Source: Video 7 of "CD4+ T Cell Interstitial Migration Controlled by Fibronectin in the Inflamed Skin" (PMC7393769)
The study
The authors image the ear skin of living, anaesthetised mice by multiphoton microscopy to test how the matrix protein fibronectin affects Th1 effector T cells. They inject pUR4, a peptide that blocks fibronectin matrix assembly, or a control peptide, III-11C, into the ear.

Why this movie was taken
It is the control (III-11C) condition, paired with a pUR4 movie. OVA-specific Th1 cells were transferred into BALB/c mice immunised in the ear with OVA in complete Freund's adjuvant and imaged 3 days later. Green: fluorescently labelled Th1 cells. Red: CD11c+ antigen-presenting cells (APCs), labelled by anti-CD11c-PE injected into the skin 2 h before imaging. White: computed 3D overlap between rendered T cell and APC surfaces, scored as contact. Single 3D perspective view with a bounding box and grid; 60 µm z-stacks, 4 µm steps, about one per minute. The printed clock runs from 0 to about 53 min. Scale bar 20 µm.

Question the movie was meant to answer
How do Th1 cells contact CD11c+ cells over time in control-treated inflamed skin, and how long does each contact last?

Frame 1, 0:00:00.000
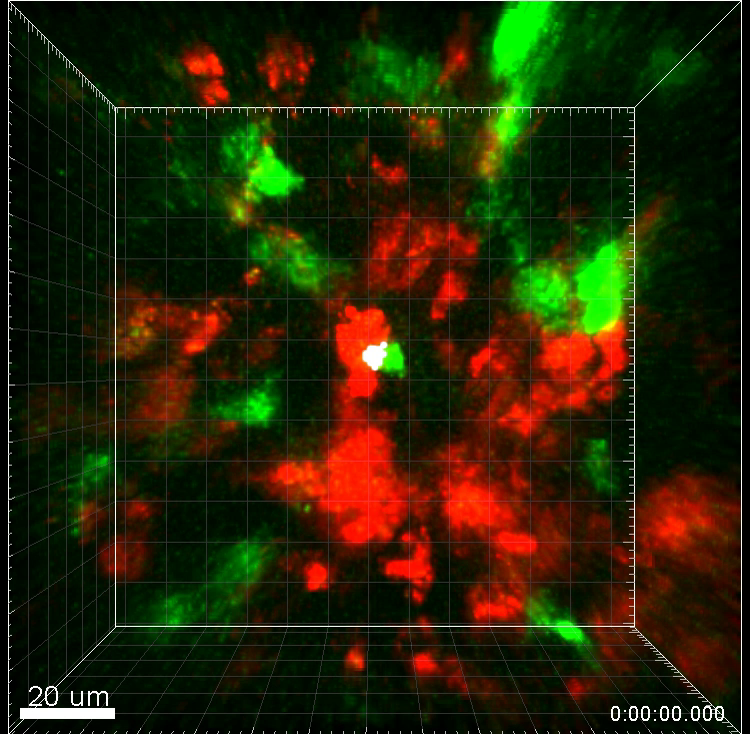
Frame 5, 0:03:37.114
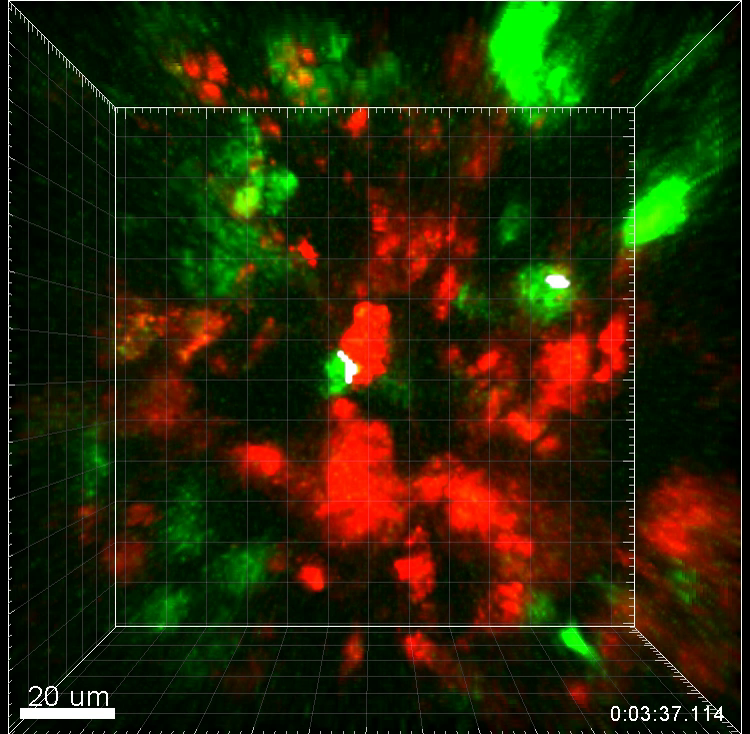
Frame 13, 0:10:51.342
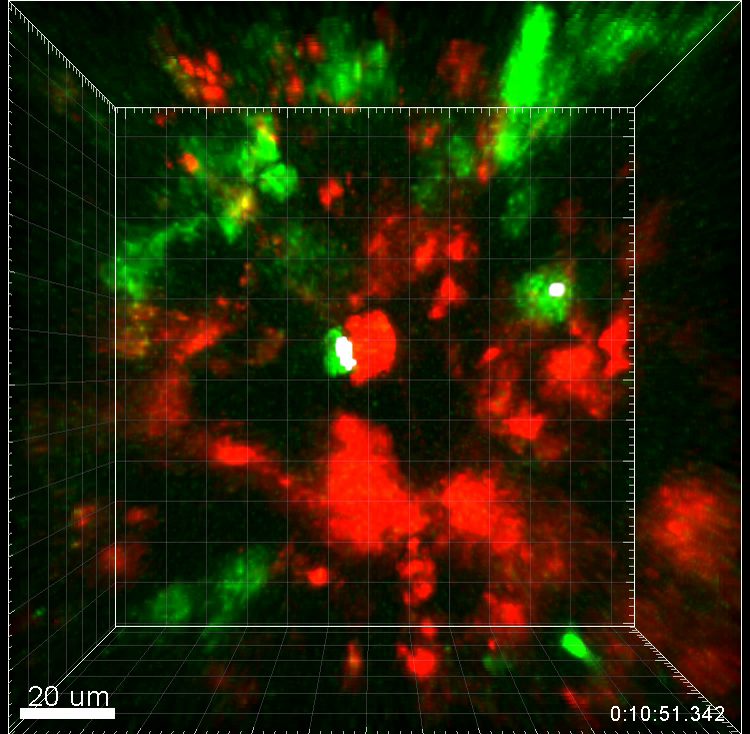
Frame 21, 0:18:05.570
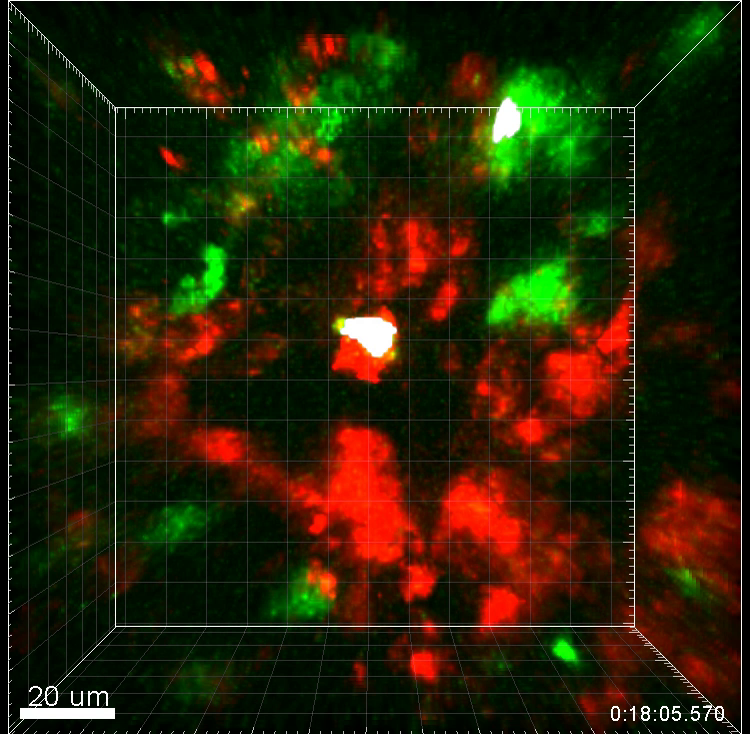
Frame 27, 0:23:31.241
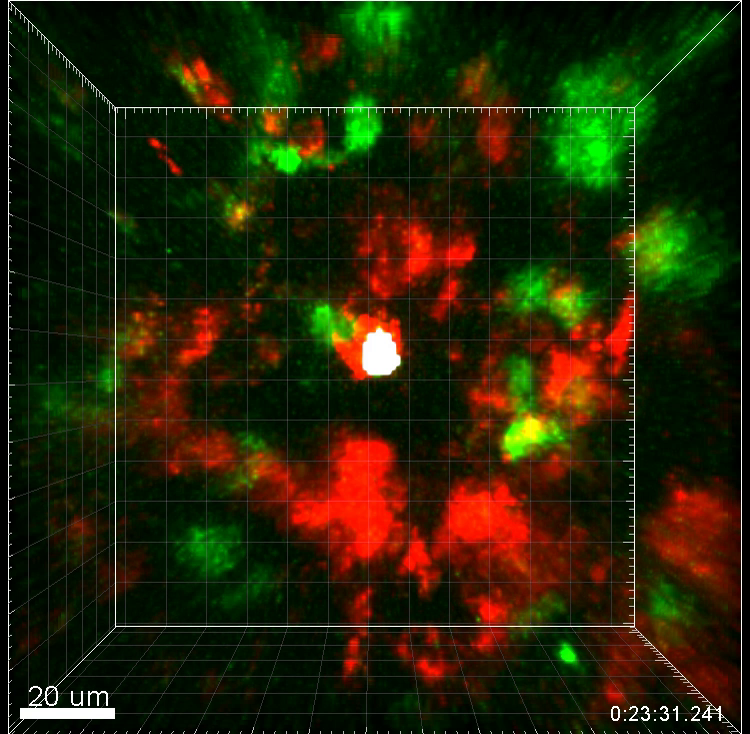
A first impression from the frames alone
The long-contact Th1 cell appears to orbit its APC repeatedly in one direction. Seen: the scored overlap starts on the lower right flank, crosses to the lower left (frames 2-4), and rests on the left to about frame 16. It then climbs to the upper left (19) and top (21), moves to the lower right (22-24), lies over the right-hand face (26-27), and passes through the lower left (29) to the upper left (31). Apart from a small shift back around frames 26-27, these positions advance clockwise in this view and total more than one full turn. The notes describe crawl-and-hold cycles but not a consistent direction. Inference: the cell may keep one polarity axis while integrins hold it on a curved surface, so a stable front carries it around the APC rather than off it. The orbit could also let one T cell scan most of the APC surface. Random back-and-forth crawling across the face nearest the viewer is the main alternative.

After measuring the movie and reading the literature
A T cell crawls around its partner cell
In inflamed mouse skin, one T cell (1 of 1 followed in full) appears to stay attached to one antigen-presenting cell for about 28 minutes while crawling from side to side around it, mostly clockwise in the projected view, but this single flat view cannot show that it truly orbited or preferred a direction.

The test that would settle this, a 3D angle from raw stacks, cannot be run on a projected movie. What follows is one cell in one view.

A T cell that finds an antigen-presenting cell can stop on it or keep crawling while attached. In this control movie one Th1 cell appears to do the second. The contact mask is present in 32 of 32 frames, about 28 min, while the T cell lies at the right, left, upper left, lower right, bottom and left again. About the APC centroid its projected angle turns -565 degrees, with 20 clockwise and 3 anticlockwise steps; a second segmentation gives -547. Travel comes in three bursts, with a slow stay on the left and a 29-degree reversal. Drift is too small to explain it.

The word 'orbit' is not secure. The overlap covers the APC centroid in 5 of 6 frames checked, including 21 and 22, the largest step. Most of the frame 21 overlap is on the upper right, favouring clockwise passage, but 18% of plausible centres flip it and the net can fall to -161 degrees. Frames 1-3 involve a two-lobed APC. From frame 4 to 29 the turn is -347 degrees.

An identity swap at 29-31 is possible but disfavoured by Figure S6A, another view of the same moment, which shows one crescent and a separate neighbour.

Is the direction meaningful? Block shuffles give p from 0.0009 to 0.03, and a persistent walk on a sphere reaches this turn in 3-10% of runs with modest turning, under 1% with more. So some persistence is likely, but the case was chosen after viewing and has three fast bursts. Bursts match normal control speed, yet the mean, 1.9 um/min, is just under the paper's arrest cut-off. A polarity or integrin cause is untested.

It did not repeat: the Video 6 contact under pUR4 turns about 20 degrees. Within this movie, one other contact drifts -57 degrees but gains a second T cell, and one could not be tracked. With one cell per condition, no treatment effect is claimed.

The paper plots contact duration, not position. Durable contact with continued crawling is known on cell-sized spots, and its authors infer it for T-DC pairs in tissue. What remains is a vivid example in inflamed skin, with a suggestive but unproven direction.

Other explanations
1) A sustained one-way orbit driven by a stable polarity axis, about 10%. For: 20 v 3 steps, block-shuffle p values. Against: overlap over the centroid in 5 of 6 checked frames, reversal at 23-26, one cell, no uropod or actin marker.
2) Criss-cross crawling over one face, with a projection-made winding, about 10%. For: 18% of centres remove the full turn; centroid covered. Against: the cell visits most of the rim.
3) Identity swap with a neighbour at frames 29-31, about 10%. For: the green masses touch at frame 30 and the neighbour reaches the APC at 29. Against: two objects before and after, with the shorter no-swap displacements (inference); Fig. S6A at 26:14 shows, from another view, one crescent on the APC and a separate neighbour. With a swap, -460 deg remains to frame 29. A second, dim green cell passes the APC at frames 4-11, but the bright attached cell stays visible on the left then.
4) Drift: the landmark moves at most 11 px, slowly, against a loop about 60 px wide; not the cause. APC rotation: untested, red saturated.
5) Duplicate frames: none found among frames 1-40.

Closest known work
Nearest: PMC5775504 (opened, keyword passages). Same: T cells keep durable contact with cell-sized stimulatory spots while still crawling (kinapse), and the authors say motile crawling can be gleaned from published T-DC images in situ. Differs: flat artificial spots, naive and memory T cells; no one-way turning in the passages read. Left as new: only an in vivo effector Th1 example in skin, with a projected clockwise path; n = 1.
PMC6743022 (opened, passages): kinapse- v synapse-like motility in lymph nodes, no angular position.
PMC3063765 (opened, passages): effector CD8 cells often stay on one area of a DC for up to 1 h, the opposite behaviour.
PMC5821889 (opened, passages): CD4 cells and monocytes in glomeruli, no circling in passages read.
Ten title-and-abstract searches found no report of one-way orbiting; this is weak evidence of absence.

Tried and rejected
Independent sign shuffle (p about 2e-5) rejected because steps are correlated; block shuffles reported instead. Overlap area as a depth measure rejected: the white is an opaque overlay. APC rotation from red texture failed through saturation. Automatic angle for the right-hand contact (frames 40-49) failed: the mask jumps at 41 and 45, so its net figure is discarded. My earlier by-eye statement that two other contacts do not circle is withdrawn: one drifts -57 deg with a second cell present, the other is unmeasured. Red signal in the T cell as an identity tag is inconclusive: yellow at 19-21 and 31-38 but not between. One search was refused for quota.

